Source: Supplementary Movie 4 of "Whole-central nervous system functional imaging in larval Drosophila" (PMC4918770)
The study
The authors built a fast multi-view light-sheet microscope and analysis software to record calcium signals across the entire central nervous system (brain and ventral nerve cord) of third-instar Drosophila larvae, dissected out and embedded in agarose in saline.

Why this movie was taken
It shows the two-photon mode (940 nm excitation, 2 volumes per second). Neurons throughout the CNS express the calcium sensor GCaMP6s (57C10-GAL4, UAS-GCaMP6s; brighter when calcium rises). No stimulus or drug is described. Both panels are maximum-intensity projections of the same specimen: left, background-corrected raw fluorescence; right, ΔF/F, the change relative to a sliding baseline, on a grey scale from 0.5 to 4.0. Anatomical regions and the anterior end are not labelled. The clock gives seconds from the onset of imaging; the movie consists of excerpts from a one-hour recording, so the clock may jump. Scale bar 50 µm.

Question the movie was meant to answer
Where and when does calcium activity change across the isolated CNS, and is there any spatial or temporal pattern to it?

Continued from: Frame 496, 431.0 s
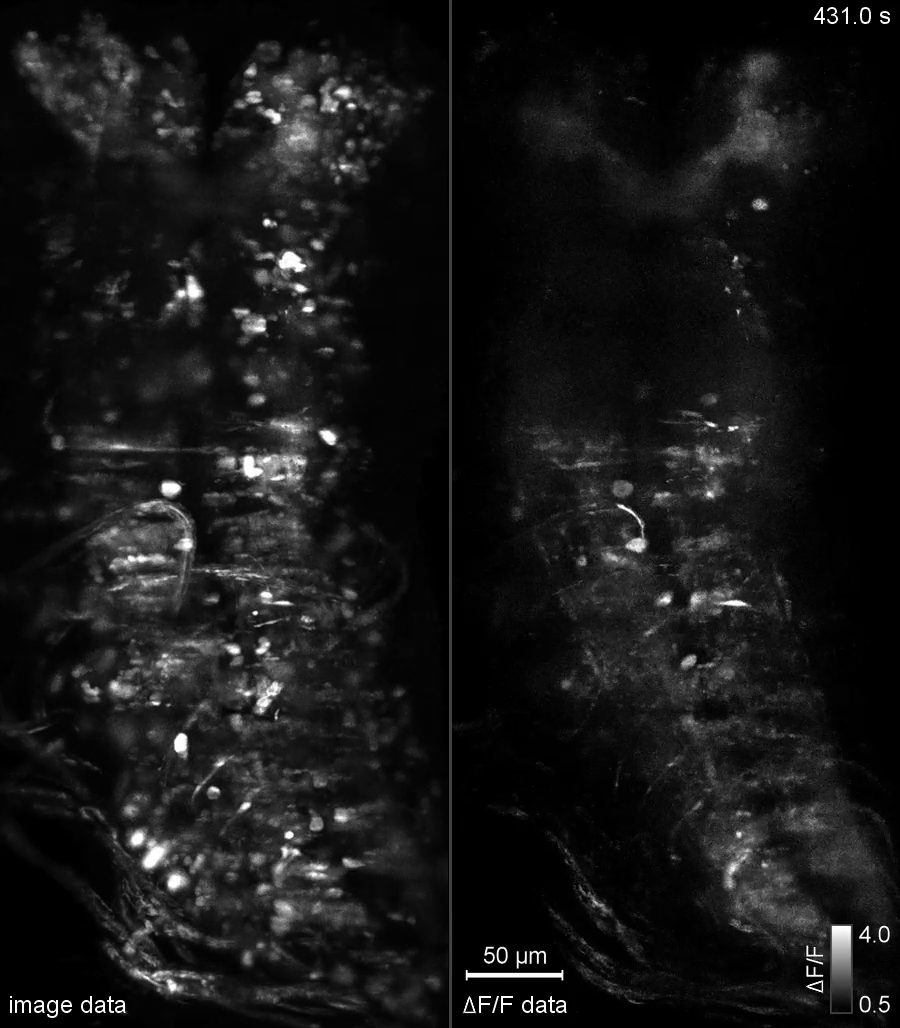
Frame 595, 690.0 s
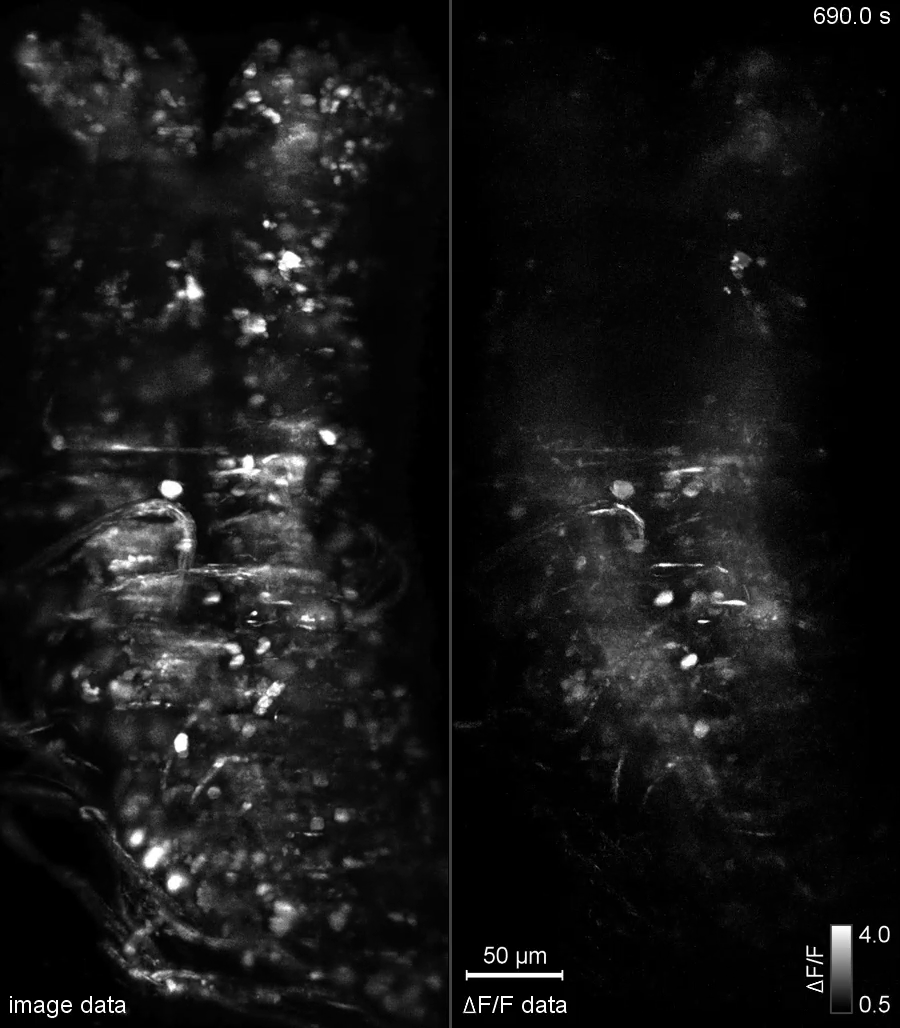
The CNS ends its bilateral bout, rests, and later starts another with less brain involvement. The far tip dims after 432.5 s, then it and its nerves fire a second pulse at 438.5 s. After neither pulse does a crest move toward the brain, so the terminal segments seem able to burst on their own without launching a forward wave. By 447.5 s the cord's neuropil is nearly silent, while the lobes and the band linking them stay active, so drive from the lobes cannot alone sustain cord output.

After a clock jump, the CNS is almost silent at 673.5 s. The cord's middle neuropil activates from 678 s, just before one lobe does weakly, and by 682.5 s it is active on both sides. By 690 s it has strengthened with little advance toward the dark far end, while midline somata load at successively more distant levels; this resembles the build-up that preceded earlier waves. The curved bundle lit before the nearby soma, which remains weak, so other neurons' axons probably contribute.

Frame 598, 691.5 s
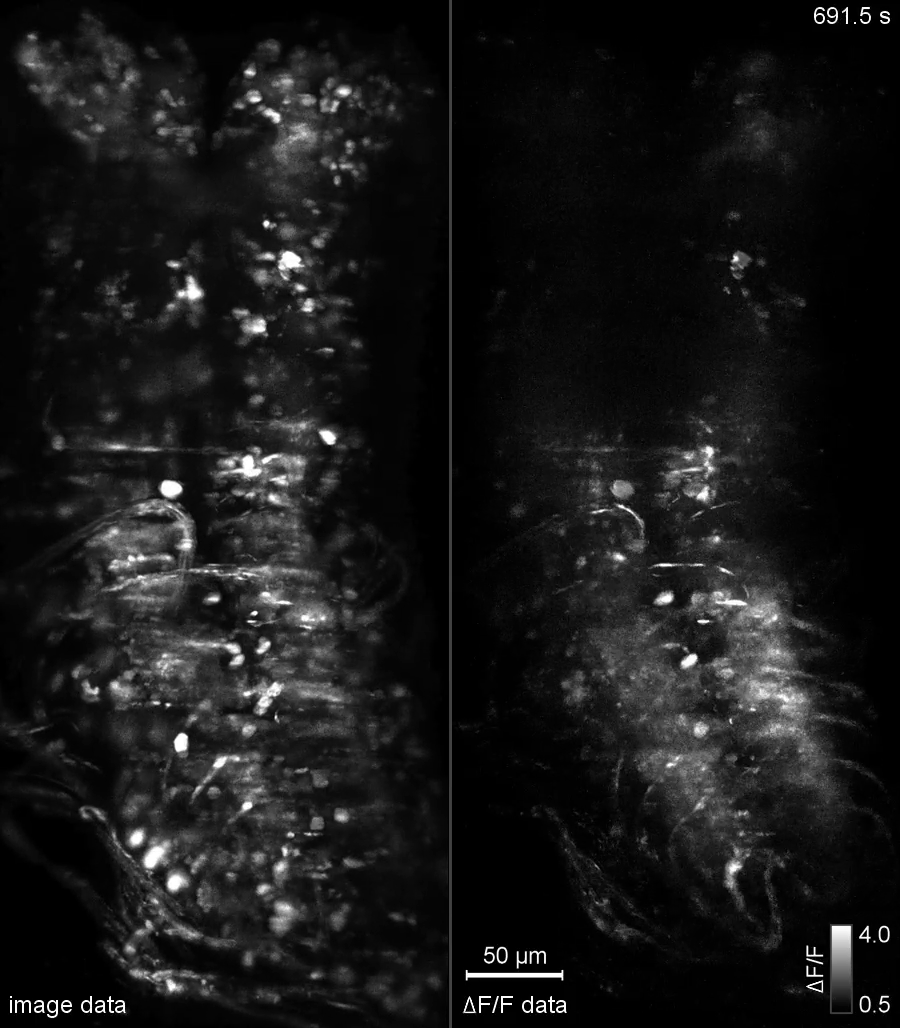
The cord abruptly passes from its bilateral build-up to another wave away from the brain, caught with its front part-way. In 1.5 s calcium rises through roughly 100 µm of neuropil, strongest at the middle levels of the side with the weakly active lobe, progressively less farther down, and barely beside the tip. The opposite neuropil gains less and mainly at more distant levels. Several nerve roots on the stronger side and far-end nerves brighten, probably as motor output leaves the recruited segments. Looping processes at the tip are bright before the neuropil around them, as in earlier waves, so some long axons may run ahead of a front that otherwise fits segment-by-segment relay.

Diffuse neuropil nearer the brain dims on both sides, perhaps through inhibition, yet a cluster of somata and short processes there brightens, so that level is not simply shut off. The lobe does not strengthen, giving no sign that it times the wave. Several midline somata were already loaded beforehand, so my explanation that the wave itself loads them cannot apply to every bout.

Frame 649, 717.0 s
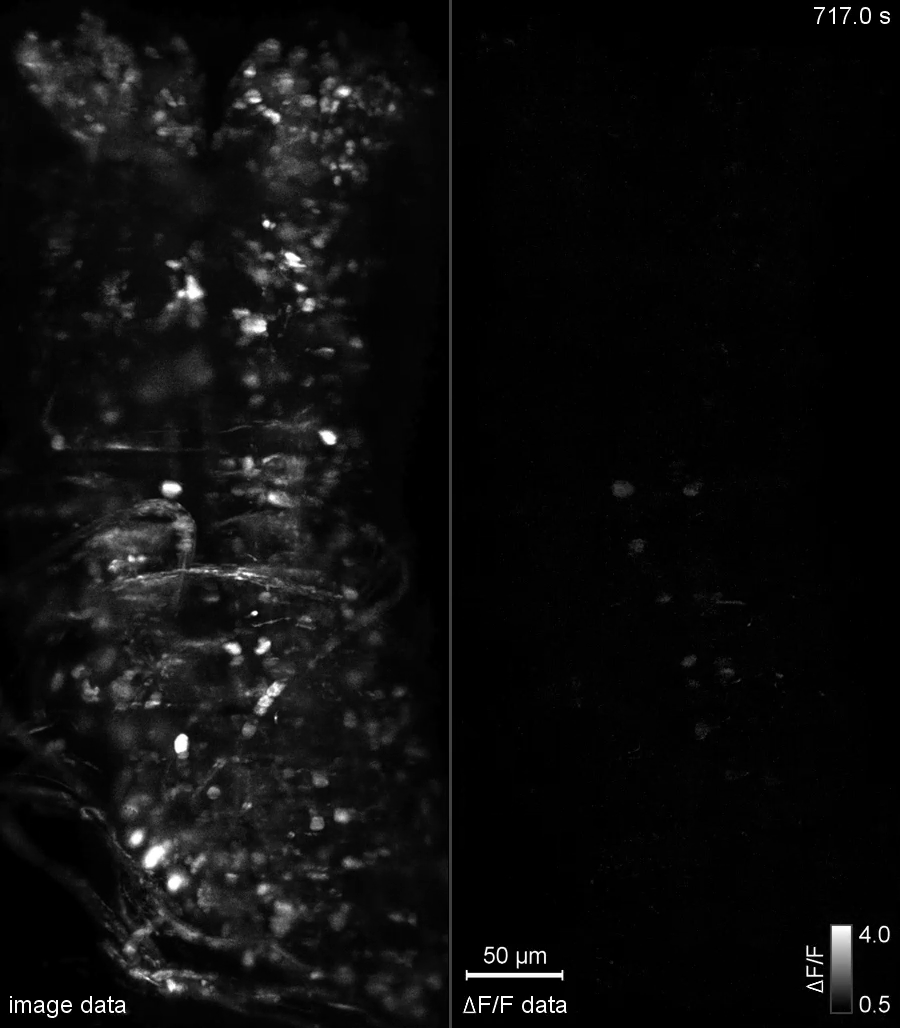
The cord completes its wave and then returns to rest. The front reaches the tip by 693 s, so this burst also travels away from the brain. By 696 s calcium has dropped in the tip's looping processes, the far nerves and the distant neuropil, while neuropil nearer the brain, around the curved bundle and on the favoured side, has partly recovered after dimming during the wave. Such recovery followed the earlier waves too, perhaps as these circuits escape inhibition. Most synaptic activity has gone by 700.5 s.

The favoured-side lobe keeps fading through the wave and is faint by 696 s, so sustained lobe activity is not needed to hold the cord active for those last seconds; in the fourth bout the lobe outlasted the wave.

Several midline somata, including partners of cells already lit, brighten by 696 s as the surrounding neuropil fades, so the wave probably loads some cells while others load earlier. They then dim roughly together across levels until 717 s, which fits slow calcium clearance within each soma better than a travelling signal.

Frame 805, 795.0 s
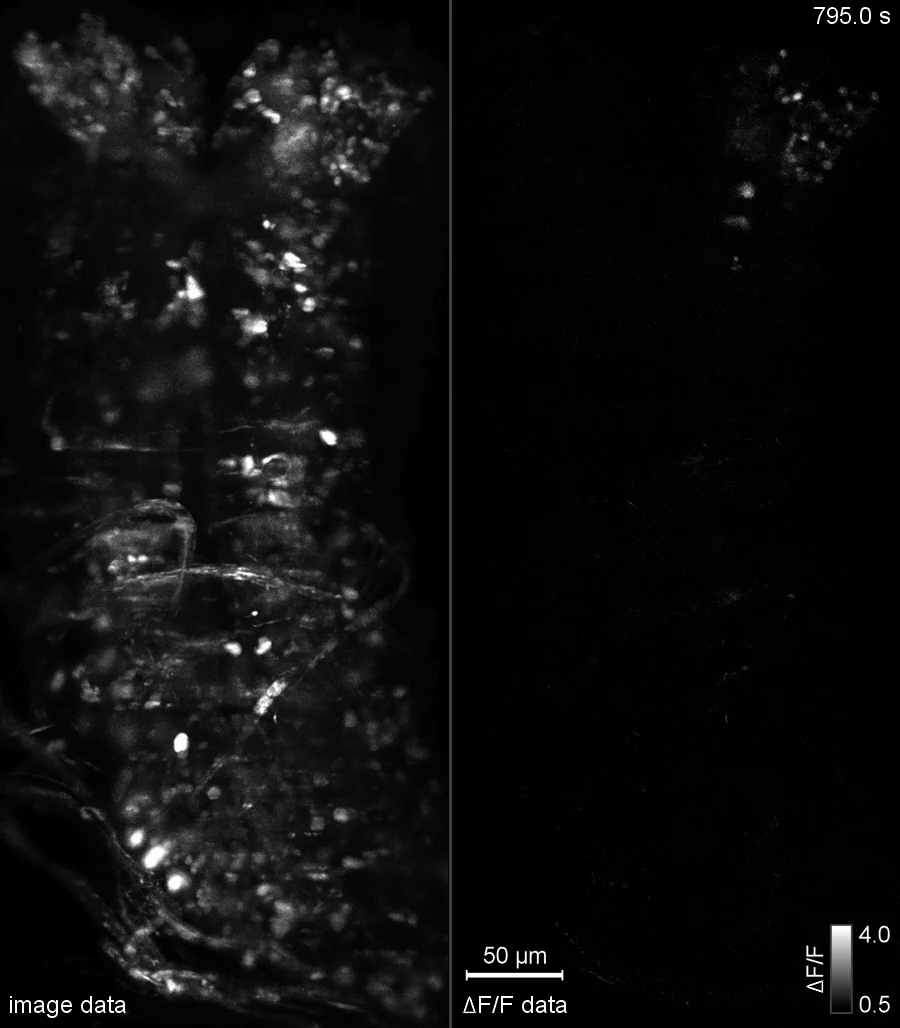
The cord completes another bilateral bout and goes quiet, while one lobe's cell bodies remain active. That lobe begins to rise by 741 s, shortly before calcium rises in middle neuropil on both sides at 742.5 s. At 747–748.5 s the far half of the cord fires on both sides almost at once, with a bright focus at the tip and weak activity in its nerves. It dims by 751.5 s with no clear travelling crest, like the tip pulses of the bilateral bout at 431–438.5 s. By 756 s commissural fibres, the curved process and the midline somata are active together, while the far end is mostly dark again.

The cord's neuropil is silent by 769.5 s and its midline somata have nearly cleared by 781.5 s. Many cells in the lobe's outer cortex, however, are lit by 769.5 s and remain so at 795 s, along with somata at its base. That outlasts clearance in the cord, so those neurons probably keep firing or handle calcium more slowly; local stress or tissue shift is possible. If they are firing, their activity is not enough to drive the cord.

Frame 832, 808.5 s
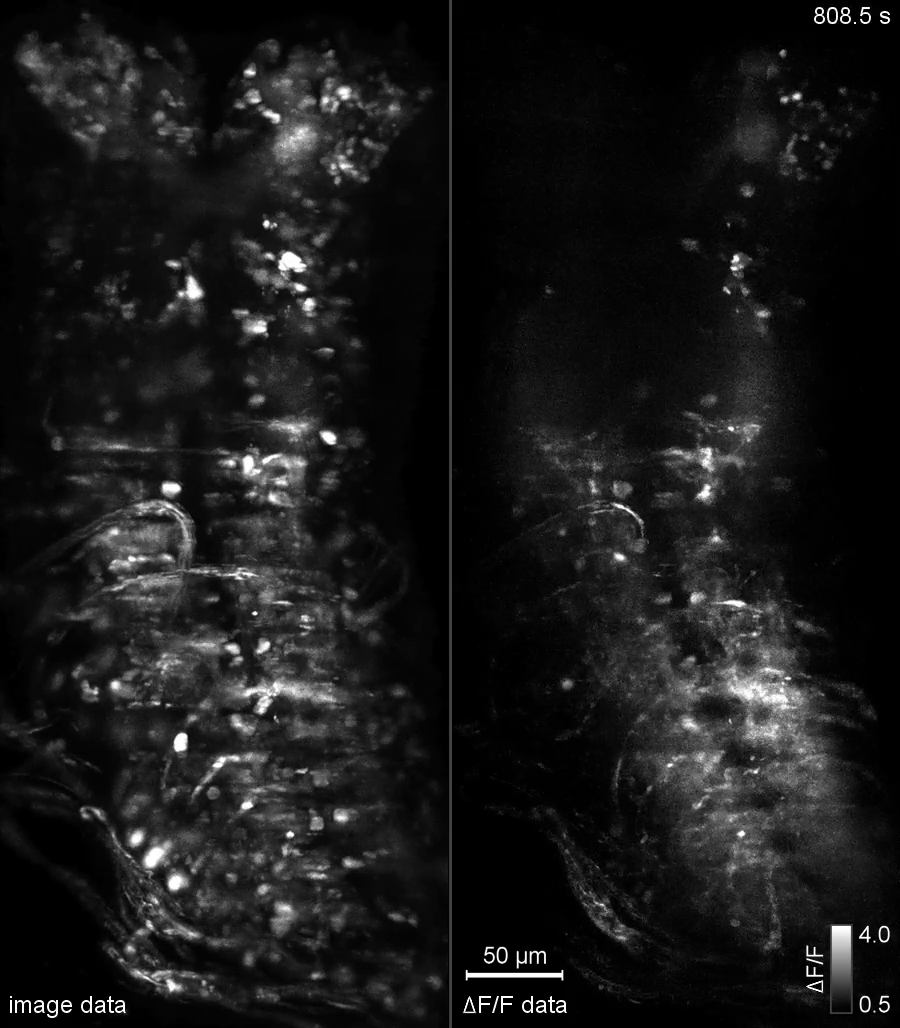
The cord starts another bout, and this time a wave runs back toward the presumed brain. The lobe whose somata stayed lit rises first in its neuropil, by 798 s, and at 799.5 s calcium rises weakly in middle cord neuropil on both sides. By 802.5 s the curved bundle, commissural fibres and midline somata have joined. At 804 s the far tip and its nerves activate, with the tip brighter than the levels between.

By 807 s the crest has moved forward from the tip, and by 808.5 s the tip's brightest cells have dimmed while neuropil roughly 80 µm nearer the brain is strongest, mainly on the favoured side. Nerve roots there brighten, probably carrying motor output. This is a forward-type wave, started at the tip, unlike the earlier tip pulses, which led nowhere; it shows that the same cord can run its relay in either direction.

The lobe's neuropil weakens as the cord intensifies, so it may help start the bout but does not scale its output.

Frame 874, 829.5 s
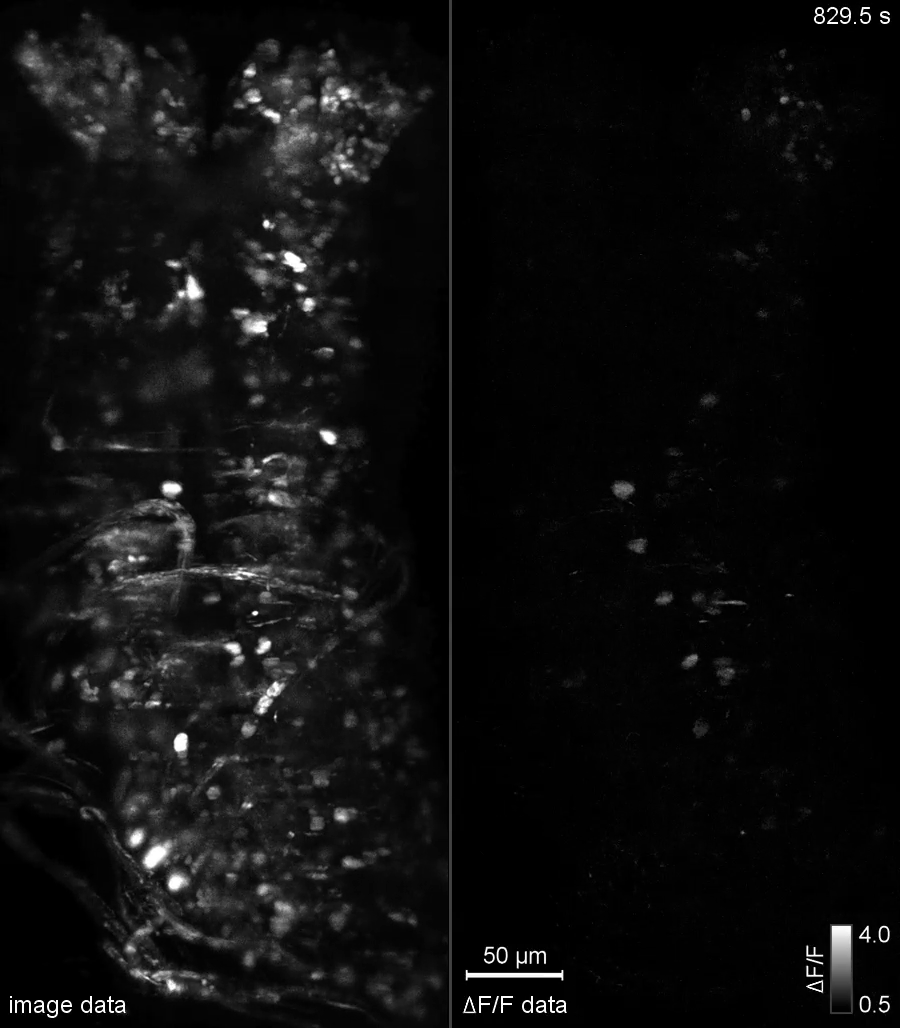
The cord finishes its forward-type wave, with activity lingering nearer the brain before rest returns. At 810 s the crest is in the middle levels on both sides, strongest on the favoured side, roughly 130 µm from where it was near the tip about 5 s earlier. By 811.5 s the far neuropil, nerves and nerve roots have dimmed sharply behind it, while brain-side neuropil has strengthened modestly on both sides; it then fades through 822 s. The crest moves at roughly half the speed of the backward-type waves, and in other isolated cords forward waves are also the slower kind (PMC4637366). The most distant midline somata appear only by 816 s, after the wave has passed them, which fits their usual lag.

The favoured-side lobe's neuropil stays active to 822 s and is only faint at 826.5 s, outlasting most cord activity, so lobe drive alone again fails to sustain output. By 829.5 s mainly midline somata and one short process still hold calcium. The lobe's long-lit cortical cells have also dimmed in ΔF/F but remain bright in raw fluorescence, so the sliding baseline may be absorbing sustained calcium.

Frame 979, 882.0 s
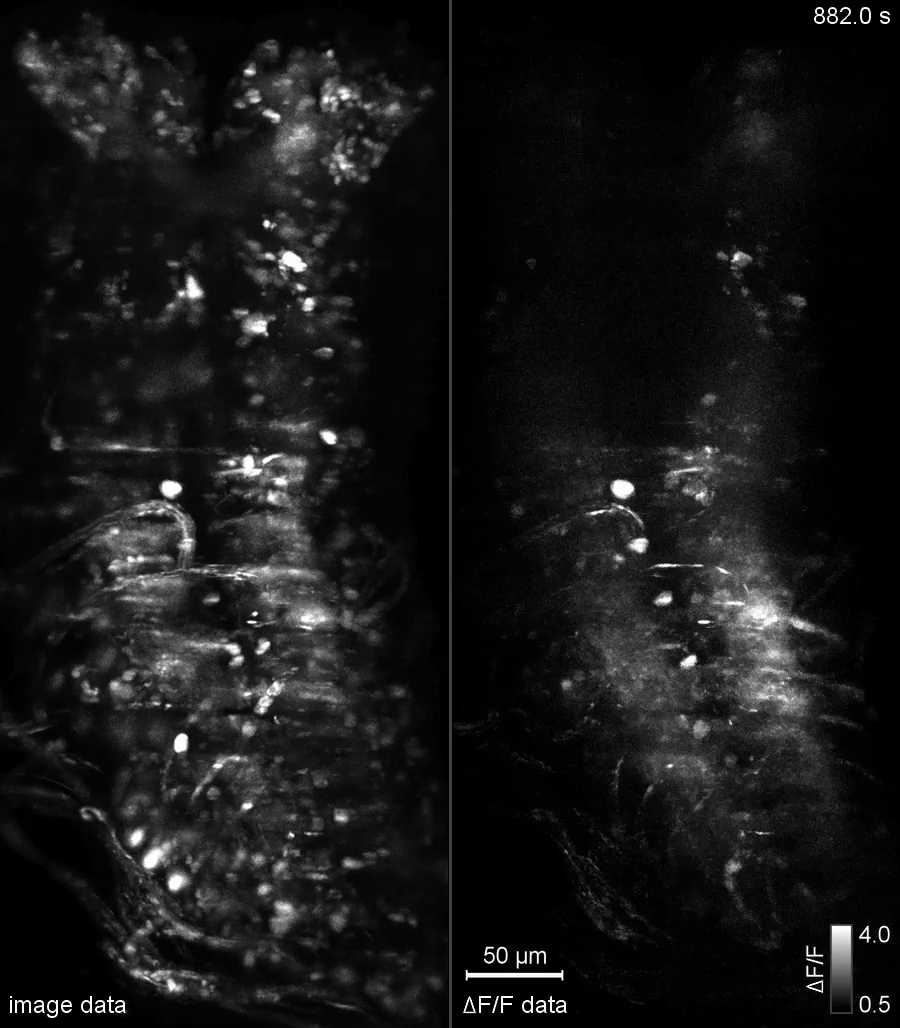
The cord clears its calcium, rests, then starts a bout in which a tip pulse comes first and a wave is just leaving the middle at the end. The midline somata have nearly cleared by 847.5 s, and at 856.5 s only faint fibre signals remain. By 864 s a commissural fibre and its curved continuation are active while surrounding neuropil is almost silent. These neurons may help recruit the bout, although calcium also rises faster in thin processes.

By 873 s brain-side neuropil, one lobe and the whole length of the cord are active, with a bright focus at the far tip and activity in its nerves. The tip pulse fades within about 3 s without a clear crest moving toward the brain, unlike the sequence at 804–810 s, so it looks like the pulses at 431–438.5 and 747 s. Middle neuropil then builds over several seconds. At 882 s it jumps on the favoured side, roughly 120 µm from the tip, and its nerve roots carry probable motor output while the far end is still weak and the brain-side end is dimming, as at the start of earlier backward-type waves. Midline somata again load after the early neuropil rise.

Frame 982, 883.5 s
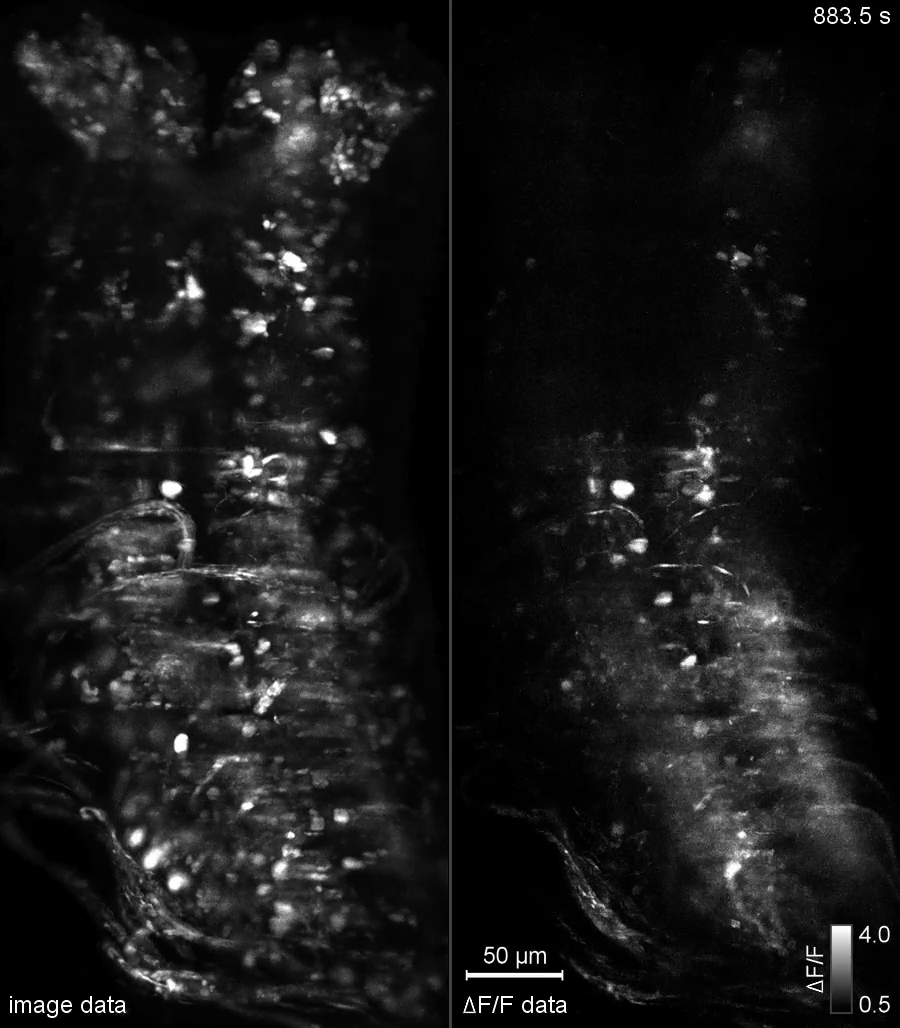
The cord's wave runs on into its far end, away from the brain. Within 1.5 s calcium rises through roughly 85 µm of distant neuropil on both sides, and a soma near the tip brightens. Far-end nerves strengthen and faint distal roots appear on the favoured side, probably as motor output. Meanwhile the strongest middle focus and its nerve root dim, as does the opposite middle neuropil, so the crest has moved on rather than spread everywhere at once. This is another backward-type wave, and the tip has now fired twice in one bout: once in an early pulse of its own and once as the end point of a wave.

Somata and short processes near the brain-side edge of the active region also brighten, with a curved fibre opposite the familiar bundle. A similar cluster rose with the 691.5 s wave and during the forward-type wave at 808.5 s, so these neurons may be active during waves of either direction. The lobe barely changes, again giving no sign that it times the wave.

